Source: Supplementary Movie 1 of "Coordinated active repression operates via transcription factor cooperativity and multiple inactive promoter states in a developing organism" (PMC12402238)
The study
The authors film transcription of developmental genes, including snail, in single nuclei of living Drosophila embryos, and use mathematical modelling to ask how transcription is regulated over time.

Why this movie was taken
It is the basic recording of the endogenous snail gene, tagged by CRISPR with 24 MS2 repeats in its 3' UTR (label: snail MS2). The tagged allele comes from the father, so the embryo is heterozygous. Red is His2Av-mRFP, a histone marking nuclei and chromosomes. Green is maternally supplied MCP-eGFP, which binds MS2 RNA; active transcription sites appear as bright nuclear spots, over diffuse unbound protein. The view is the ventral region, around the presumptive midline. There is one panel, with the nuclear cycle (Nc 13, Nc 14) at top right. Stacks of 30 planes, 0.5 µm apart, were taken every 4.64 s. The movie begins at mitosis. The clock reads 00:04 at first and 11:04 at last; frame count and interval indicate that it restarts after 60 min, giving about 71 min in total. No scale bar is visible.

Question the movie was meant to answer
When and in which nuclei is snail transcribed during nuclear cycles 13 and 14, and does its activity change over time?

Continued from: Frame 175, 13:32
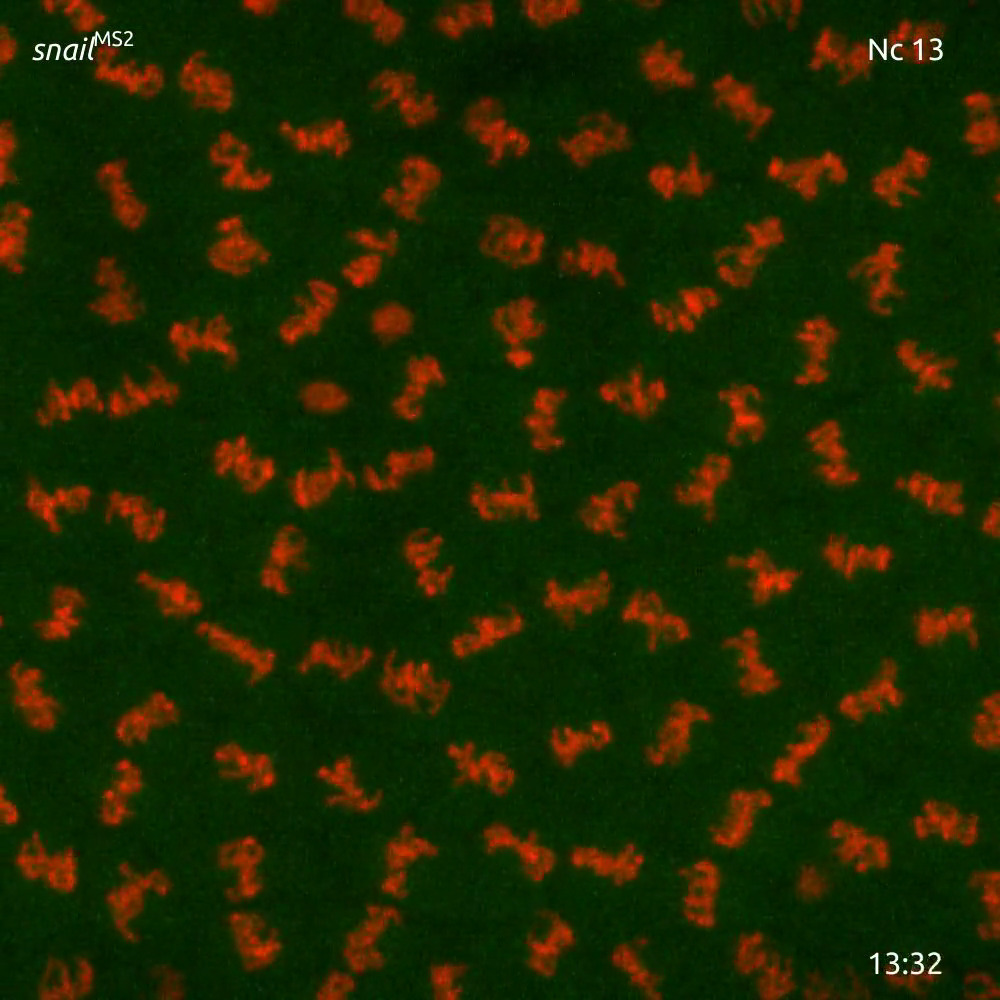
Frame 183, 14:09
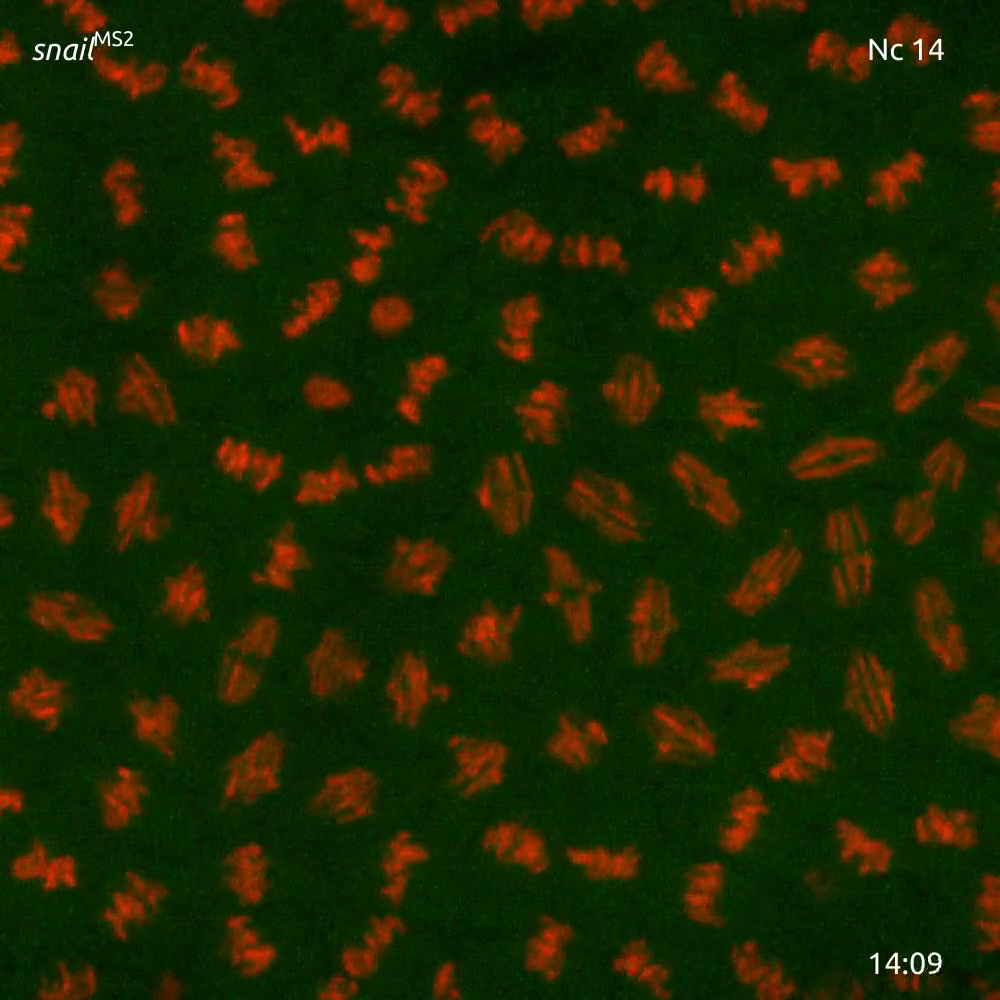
The nuclei now enter anaphase of mitosis 13, and snail stays silent as each replicated paternal allele is sorted to the daughters. The first clear sign is at 13:50, when one plate at one end of the central band opens into parallel His2Av strands. It forms two sister sets by 13:59, and by 14:09 they have moved apart, still linked by trailing chromatin. Its neighbours follow by 13:59, then most of the band, including its far end, by 14:09, while both flanks largely hold metaphase plates.

The band that condensed first therefore also separates first, so the flanks' apparent catch-up at metaphase did not erase their lag. In other syncytial fly embryos, Cdk1 waves set mitotic timing; a similar gradient probably stages APC/C activation here.

The movie's "Nc 14" label thus precedes interphase: no MCP spots are visible, and new nuclei have not formed. Two damaged nuclei do not divide, and the third has almost vanished, consistent with sinking.

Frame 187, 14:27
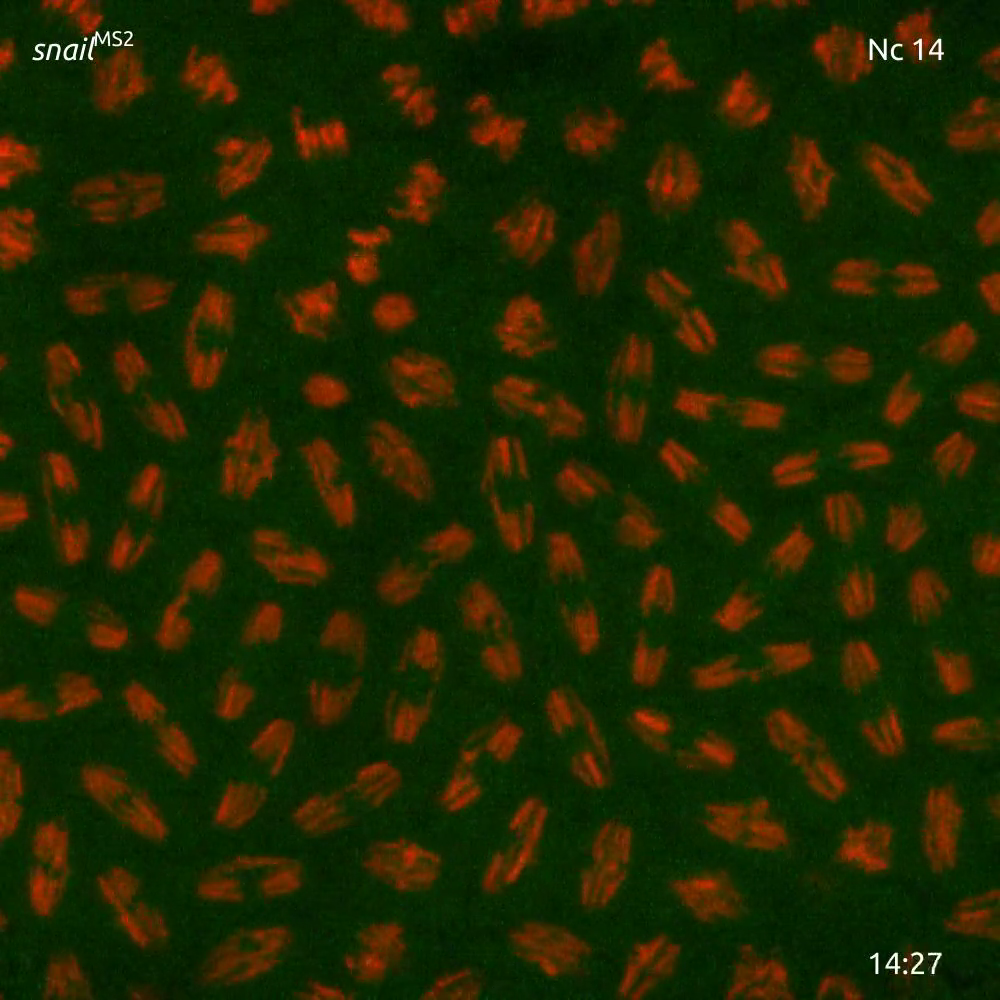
Anaphase spreads outward from the central band into both flanks, distributing copies of the still-silent snail-MS2 allele. Band nuclei that were parallel His2Av strands at 14:09 are now mostly separated sister sets, and several that were still plates pass through strands at 14:18 to parted sets at 14:27. Once cohesion is lost, each nucleus therefore separates its chromatids within about 20 s, while neighbours start seconds apart.

The flanks do not respond equally: one is now almost wholly in anaphase, whereas the outer part of the flank holding the two damaged nuclei still keeps metaphase plates. The order broadly repeats that of condensation, as if mitotic exit follows entry after a similar delay; APC/C activation trailing the Cdk1 wave would probably do this.

Thin His2Av strands still join many pairs, often along the spindle's edge, fitting long trailing arms; lasting bridges cannot yet be judged. The two damaged nuclei remain undivided. No MCP spots appear.

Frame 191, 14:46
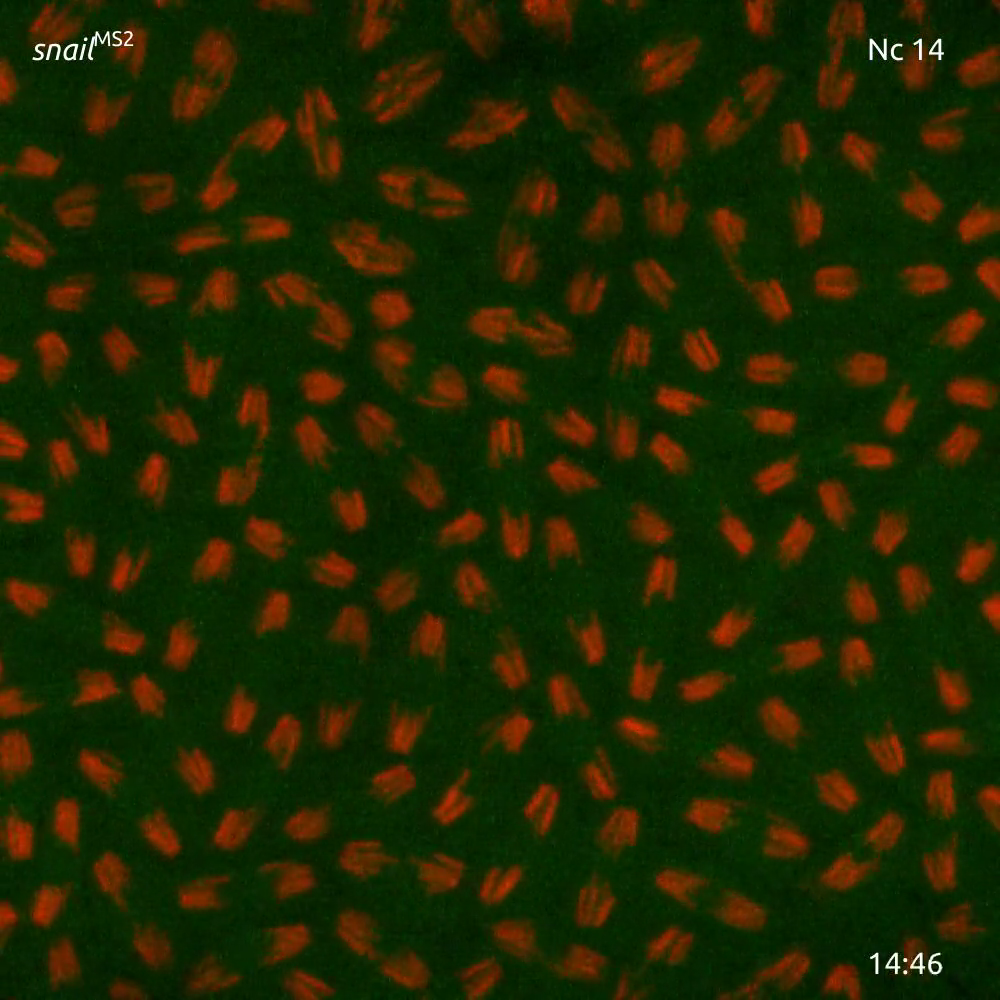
Anaphase reaches the last nuclei in view, so nearly every one has now split its replicated chromosomes, including snail-MS2 where present, into two sets. In the lagging outer flank, several nuclei still hold plates or ragged masses at 14:36. By 14:46 these have become parallel His2Av strands or parted sets, and no clear metaphase plate remains. From the first opening at 13:50, the wave took just under a minute to cross the field, so the flank was delayed rather than arrested.

In the band and the other flank, sisters keep moving apart, probably by spindle elongation, while His2Av arms trail toward the former midzone and begin to draw in. Most connecting strands have gone, consistent with long arms separating late. A few pairs keep a thin bridge, and whether these resolve will show if they are merely slow.

The two damaged nuclei stay smooth and undivided while their neighbours segregate. No MCP spots appear, as expected while chromatin remains compact.

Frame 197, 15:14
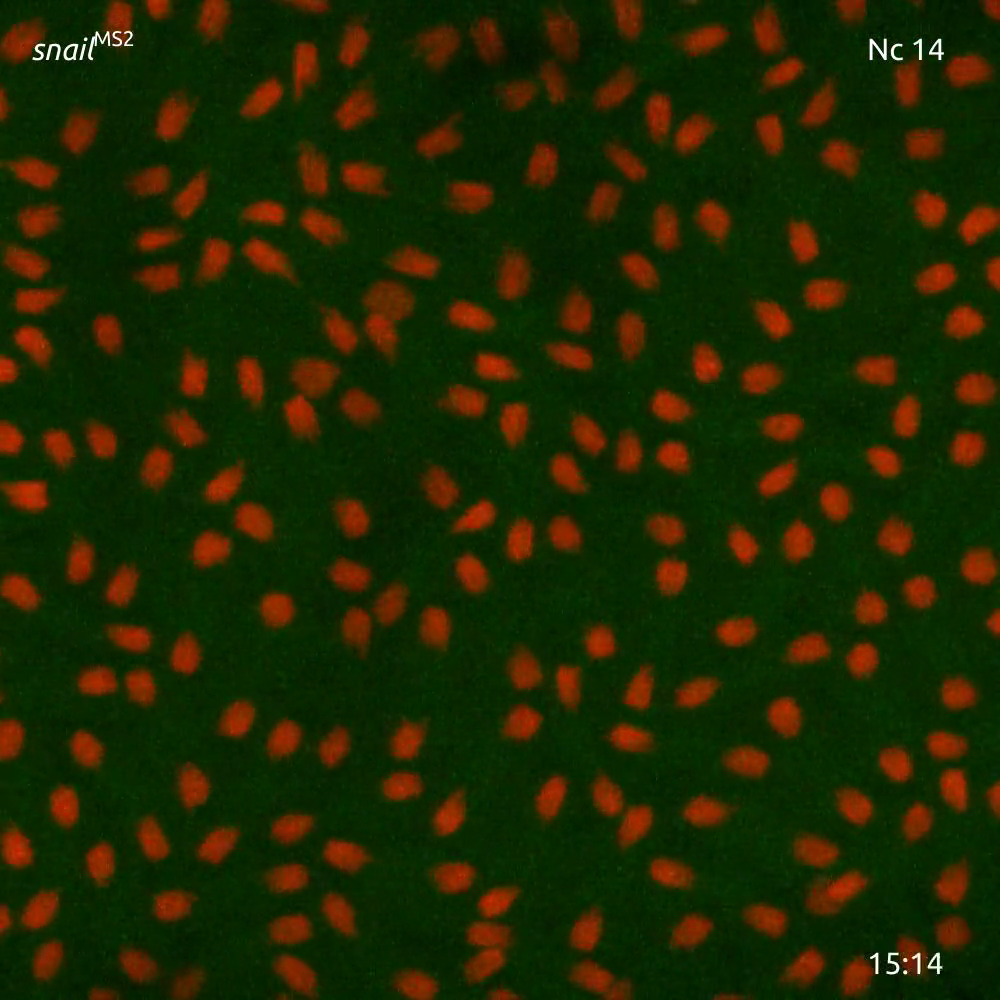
The nuclei move from late anaphase into telophase, each daughter gathering its chromosomes, including snail-MS2 where inherited, into one compact mass. His2Av arms shorten through 15:04, and by 15:14 most masses look smooth and oval; nuclear envelopes are probably beginning to reform. The lagging flank keeps its delay: its last joined pairs separate between 14:46 and 15:04, and many daughters still carry tapered tails at 15:14, when those in the band and other flank are already rounder.

Nearly all thin bridges clear, so most were slow-separating arms rather than failed segregation. One pair near the damaged nuclei still has tails pointing toward each other, with a faint link last seen around 15:04.

The two damaged nuclei now dim and lose definition, and each comes to abut a normal daughter. They may be loosening their chromatin or sinking; neither fusion nor recovery can be inferred. The third, almost lost from view during anaphase, begins to return beneath a daughter at 15:14, so it had probably dipped below the imaged depth while the spindles filled the cortex.

No MCP spots appear, consistent with snail remaining silent while chromatin is compact.

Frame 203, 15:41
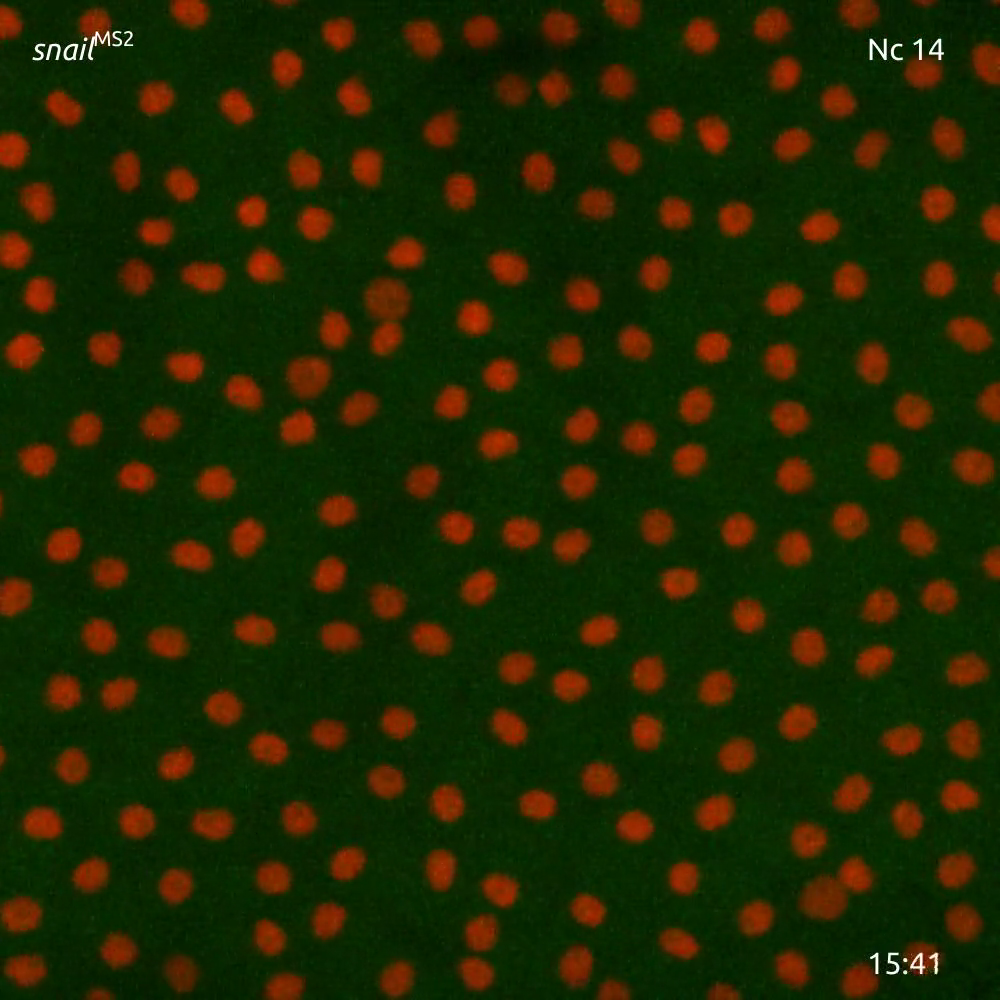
Telophase nears completion as each daughter nucleus packs its chromosomes, including any inherited snail-MS2 allele, into a smooth, round body. His2Av tails shorten first in the band and the other flank, while many lagging-flank daughters still taper at 15:23. Nearly all are oval or round by 15:41, including the pair whose tails had pointed at each other, so its link was probably only slow to resolve. Some masses now have slightly paler centres, perhaps early chromatin loosening or a ring-like telophase arrangement; clear swelling has not begun. Daughters are also more evenly spaced, probably because microtubule asters push neighbours apart.

The two damaged nuclei remain larger, dimmer and distinct from the daughters they abut, arguing against fusion. In the opposite flank the third damaged nucleus keeps strengthening from 15:23 to 15:41 into a large round body beside a daughter. Its sinking was therefore temporary, and all three undivided nuclei reach the new cycle at the cortex.

No MCP spots appear: snail remains undetectable before interphase reopens the chromatin.

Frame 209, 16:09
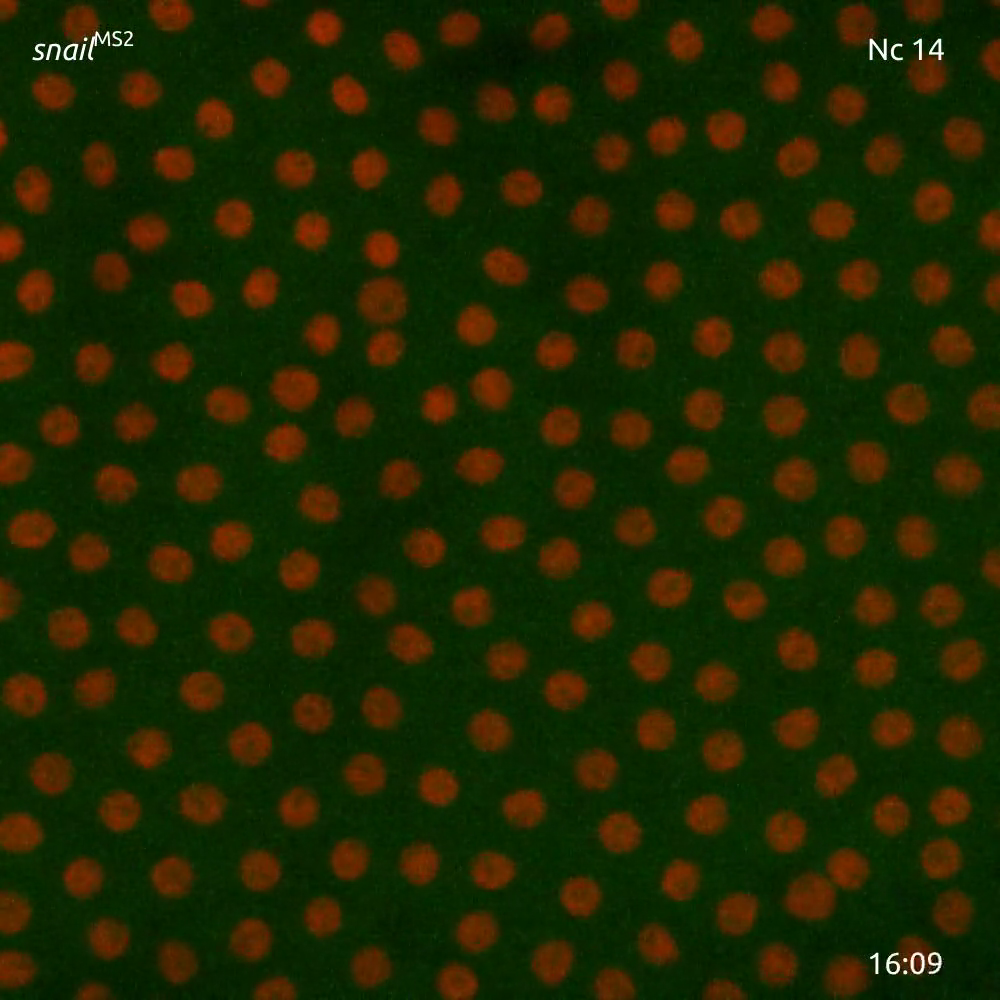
The daughter nuclei enter interphase of nuclear cycle 14, reopening the chromatin that must become accessible before snail can restart. Most swell and round up over these 28 s, while His2Av dims and turns mottled, as expected when the same histones spread through a larger volume. The change is slight by 15:51 and clear by 16:00. Cdk1 loss has probably let condensin come off, with new envelopes now importing protein and expanding the nuclei, though neither is labelled. Paler centres become commoner, supporting loosening from telophase packing.

Decondensation repeats the mitotic order: many daughters in the lagging flank, around the two damaged nuclei, stay smaller and more strongly labelled than those in the band and opposite flank. Delay thus carries into interphase.

The three damaged nuclei remain distinct beside daughters, but stand out less, mainly because neighbours have dimmed and enlarged.

No MCP spots appear. In cycle 13, they followed chromatin opening by over two minutes, so this silence does not yet mark nonexpressing nuclei.

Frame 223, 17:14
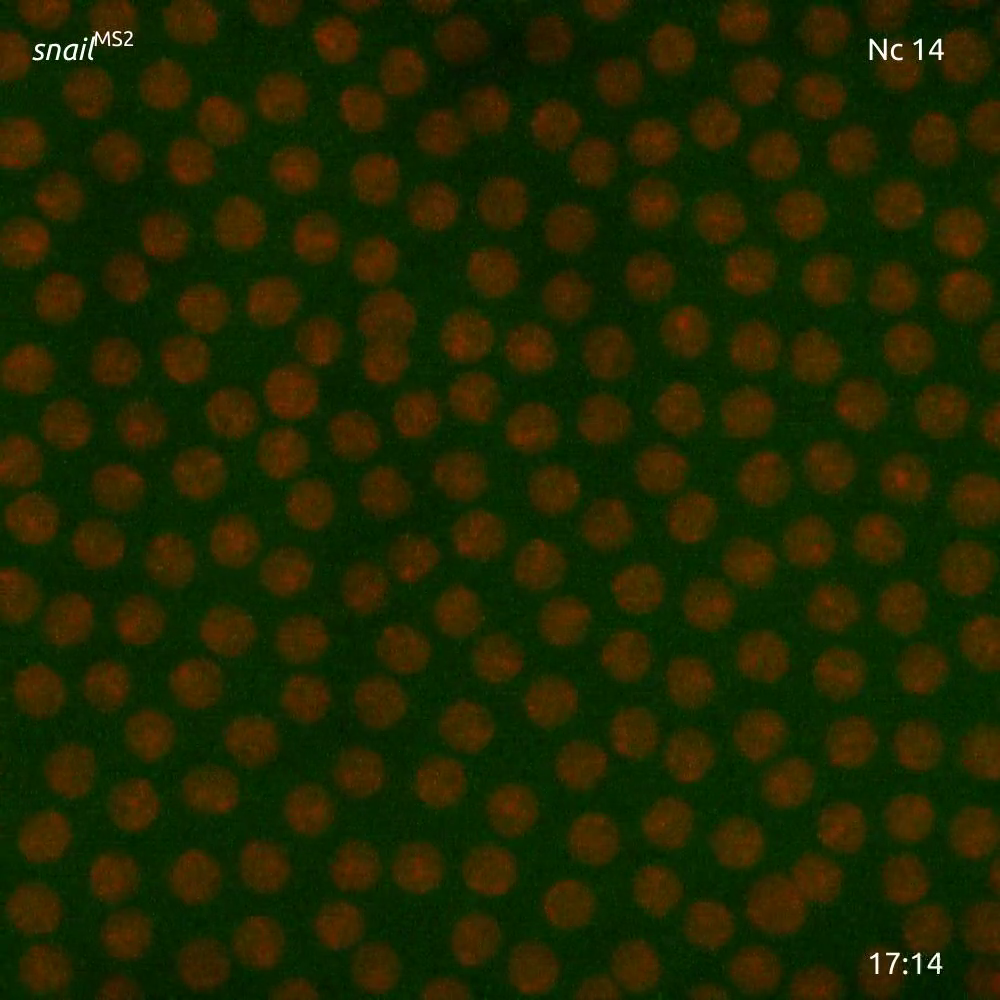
The cycle 14 nuclei keep expanding as interphase chromatin unfolds, but snail has not visibly restarted. Most become nearly spherical and roughly a quarter to a third wider, about twice the volume if they grow equally in depth. His2Av dims and spreads to match, fitting nuclear import into resealed envelopes. The lagging flank narrows its gap, since its smaller, brighter daughters also swell and fade, though slight differences remain.

The chromatin does not open uniformly: by 17:05–17:14, a few nuclei hold small persistent His2Av-rich foci in paler surroundings. These are probably clustered pericentromeric heterochromatin; they are not MCP spots and do not report transcription.

The damaged nuclei also lose His2Av intensity, so they now differ from daughters mainly in size. This could be loosening or sinking. Two overlap adjacent daughters in outline, but fusion is unproven.

No persistent MCP spots appear little more than a minute after opening began, still earlier than the cycle 13 delay, so silence remains uninformative about the snail domain.

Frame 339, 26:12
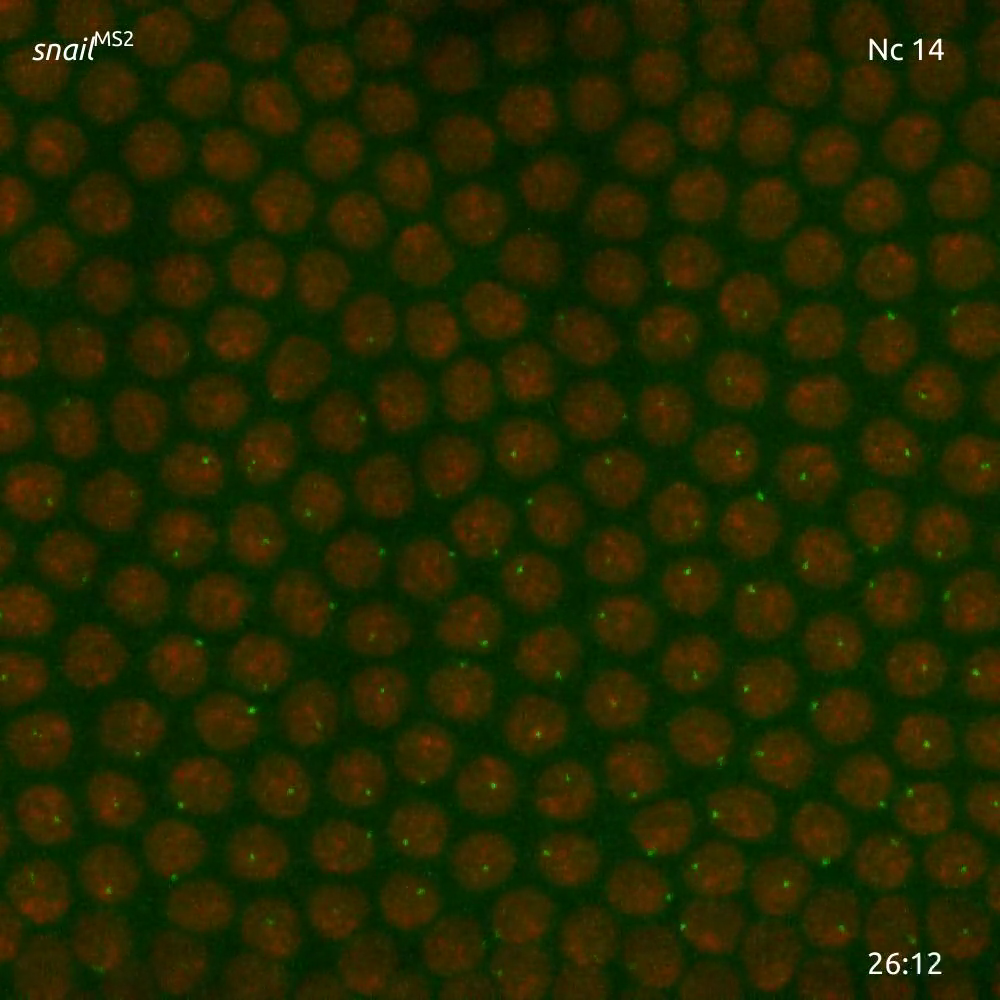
The nuclei restart snail in cycle 14, and most in the active territory soon fire together. The first faint MCP spots appear at about 18:56–19:24, roughly three minutes after chromatin began opening, much as in cycle 13, and many are clear by 20:11. Interior loci lead, while nuclei near the silent flank turn on up to a minute or more later, often weakly or briefly. That flank stays largely silent at 26:12 despite decondensed chromatin, so mitotic delay cannot explain it; limiting Dorsal and Twist probably set the edge.

Output peaks early, at about 21:30–22:10, as polymerases fill the reopened loci, and then falls. Summed spot brightness is about a quarter below its peak by 24:49 and two fifths below by 26:12, mostly because individual spots dim rather than disappear. Diffuse MCP holds steady, so each locus probably carries fewer nascent transcripts: an initial synchronous burst may be settling, or repression may already be building. Some spots are doubled, probably replicated sister loci.

Nuclei enlarge until about 22:20 and pack more regularly. All three damaged nuclei shrink and vanish, the two in the silent flank by about 22:20 and 25:08 and the third by about 23:53. The neighbours they overlapped persist separately, favouring sinking over fusion.

